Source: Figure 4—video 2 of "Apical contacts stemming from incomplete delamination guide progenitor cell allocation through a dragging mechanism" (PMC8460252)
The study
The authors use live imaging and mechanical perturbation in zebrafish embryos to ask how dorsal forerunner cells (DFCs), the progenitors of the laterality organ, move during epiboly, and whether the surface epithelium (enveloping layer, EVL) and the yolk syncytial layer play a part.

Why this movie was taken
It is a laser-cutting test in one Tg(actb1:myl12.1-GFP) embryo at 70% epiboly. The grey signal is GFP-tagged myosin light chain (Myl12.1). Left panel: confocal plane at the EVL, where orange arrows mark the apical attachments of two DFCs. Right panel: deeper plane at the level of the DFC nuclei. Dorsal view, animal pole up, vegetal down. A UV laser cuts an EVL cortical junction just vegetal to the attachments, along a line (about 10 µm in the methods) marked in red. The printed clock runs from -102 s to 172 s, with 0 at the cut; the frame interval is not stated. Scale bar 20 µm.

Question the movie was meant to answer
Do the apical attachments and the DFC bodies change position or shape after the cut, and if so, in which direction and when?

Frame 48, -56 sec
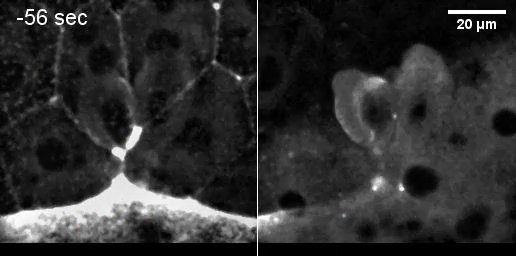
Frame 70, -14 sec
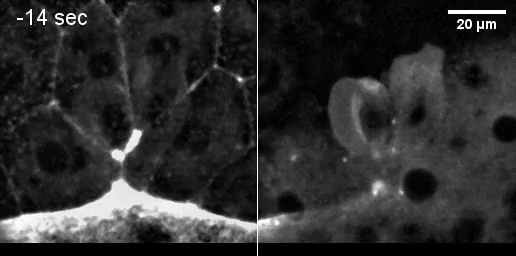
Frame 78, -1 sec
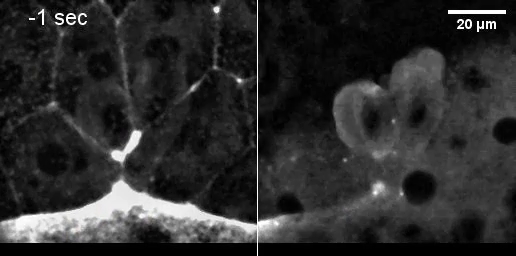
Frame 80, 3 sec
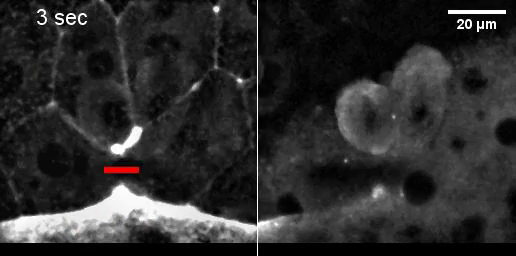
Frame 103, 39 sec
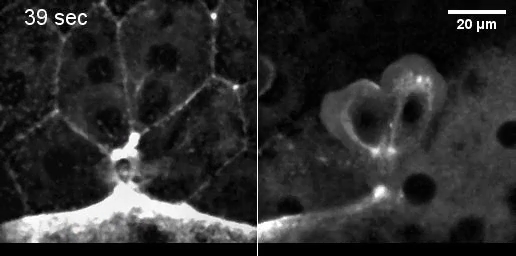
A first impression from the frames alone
DFC bodies recoil animalward when an EVL junction that is not part of them is cut. Seen: the attachments jump about 2 µm animalward by 3 s, and nuclei, the body contact and the first DFC's vegetal end shift 2-3.5 µm the same way by 12-17 s. Deep structures beside the margin hold or move vegetally. Inference: vegetal tension reaches the bodies through the small apical attachments, so the DFCs are towed. This bears directly on the question, but it is one embryo.

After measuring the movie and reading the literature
Cutting the skin junction releases towed cells
In one zebrafish embryo, a laser cut in the surface-cell junction just below two attached dorsal forerunner cells made both attachments and both cell bodies spring about 2-3 µm away from the cut within about 15 seconds before the closing wound drew them back, as the source paper itself reports.

What cannot be tested comes first. There is one cut in one embryo, with no sham, no cut on the other side of the attachments and no cut beside a detached cell. The movement can be measured; its route of force can only be inferred.

Dorsal forerunner cells hang beneath the surface epithelium by small myosin-rich attachments. If the epithelium tows them, cutting the junction on the vegetal side should let attachments and bodies move animalward. In this embryo 2 of 2 attachments and 2 of 2 nuclei do. The vegetal attachment has moved 2.2 µm in the first image after the cut and reaches 3.4 µm by 7-12 s; the nuclei reach 2.2 and 2.5 µm, and a spot on the contact between the bodies 3.0 µm. No attachment or nucleus moved animalward more than 0.3 µm in 19 pre-cut windows, and the result holds across six tracking settings. The margin recoils oppositely, distant epithelial vertices stay, and yolk vacuoles mostly continue their drift, excluding a stage shift. Outlines are poor evidence because the cells bleb.

Several results limit the first reader's account. The first cell's nucleus had not moved at 3 s. The vegetal movement of deep yolk structures is mostly not a response. The bright vegetal end of that cell lies under its saturated attachment. Most importantly, the epithelium above the cells also recoils: both overlying nuclei by 1.0-1.6 µm and the junction at the bodies' height by 1.2-1.8 µm, less than the bodies' 2.0-2.8 µm. A higher junction patch gives 1.5-2.5 µm, which overlaps, and two further patches could not be tracked reliably. Carriage by the sheet alone is unlikely; a contribution is not excluded. 

As the myosin-rich wound closes, the attachments and nuclei are drawn back past their cut-time position at 39-49 s. In the weaker yolk syncytial ablation, 3 attachments and 6 nuclei show no sustained recoil, though one nucleus makes a brief 0.8 µm return movement. Different geometry makes this only a contrast.

The source paper reports the finding: text, Figure 4C-E and the video title state the recoil, the fast body retraction and the tension conclusion. Its attached and detached cells give separate support for the attachment route. Figure 4-figure supplement 1 concerns a different perturbation. Killifish work describes sheet dragging of deep cells. What remains here is measurement detail: distances, a null, and partial recoil of the overlying sheet.

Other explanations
1) Bodies carried partly by the recoiling EVL sheet through basal adhesion (about 30% as a substantial contributor, compatible with the main reading; about 10% as sole cause). For: 2 of 2 overlying EVL nuclei recoil 1.0-1.6 µm, a junction patch 1.5-2.5 µm. Against: bodies move more than the junction at their own height; the paper's detached DFCs under the EVL lose persistent movement. The EVL directly over each nucleus cannot be separated from the DFC showing through. 
2) Stage or whole-field shift (<1%): margin goes the other way, 4 distant vertices and 4 vacuoles do not jump. 
3) Focus, blebbing or rotation posing as translation (about 5%): outlines bleb throughout and change at 3 s; but two nuclei, contact spot and attachments agree across settings. The 'vegetal end' lies under the saturated attachment and is not independent. 
4) Laser damage or a pressure pulse (about 10%): no sham; a dark band appears in the deep plane. Against: vacuole beside the cut is not pushed; smooth relaxation and reversal. The small spot's +0.2 to +0.6 µm is too noisy to decide. The YSL cut without recoil has different geometry and intensity, so is weak evidence. 
5) Active DFC contraction after wounding: not excluded, especially since DFC1 nucleus moves only after 3 s; less likely for the immediate attachment jump.

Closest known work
Nearest: PMC8460252 (opened; the source): same experiment, observation and conclusion. Left as new: only absolute distances, a null distribution and the partial recoil of the overlying EVL in this one movie. PMC5465322 (passages opened): killifish EVL spreading drags deep cells by E-cadherin contacts with the EVL basal surface, and deep cells follow an extruding EVL cell; no retained apical attachment in the passages read. Behrndt et al. 2012 is cited by the source for YSL ablation; not opened. PMC4958335 (DFC blebs) seen in search only.

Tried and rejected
Whole-field shift: rejected. Vegetal yolk movement as a response: mostly prior drift. A lag between attachment and nucleus: DFC1 nucleus reads 0 at 3 s and 1.8 µm at 7 s, but one step, a changing outline and unknown plane order make it undecidable. Recoil in the YSL-cut movie: most tracks continued vegetally; one DFC nucleus moved 0.8 µm vegetally at the first cut and 0.8 µm back between frames 47 and 49, when the ablated band darkens again, and another wobbled by up to about 0.6 µm, also before the cut. This one brief return is against a flat 'no animalward movement' statement, so I claim only no sustained recoil.

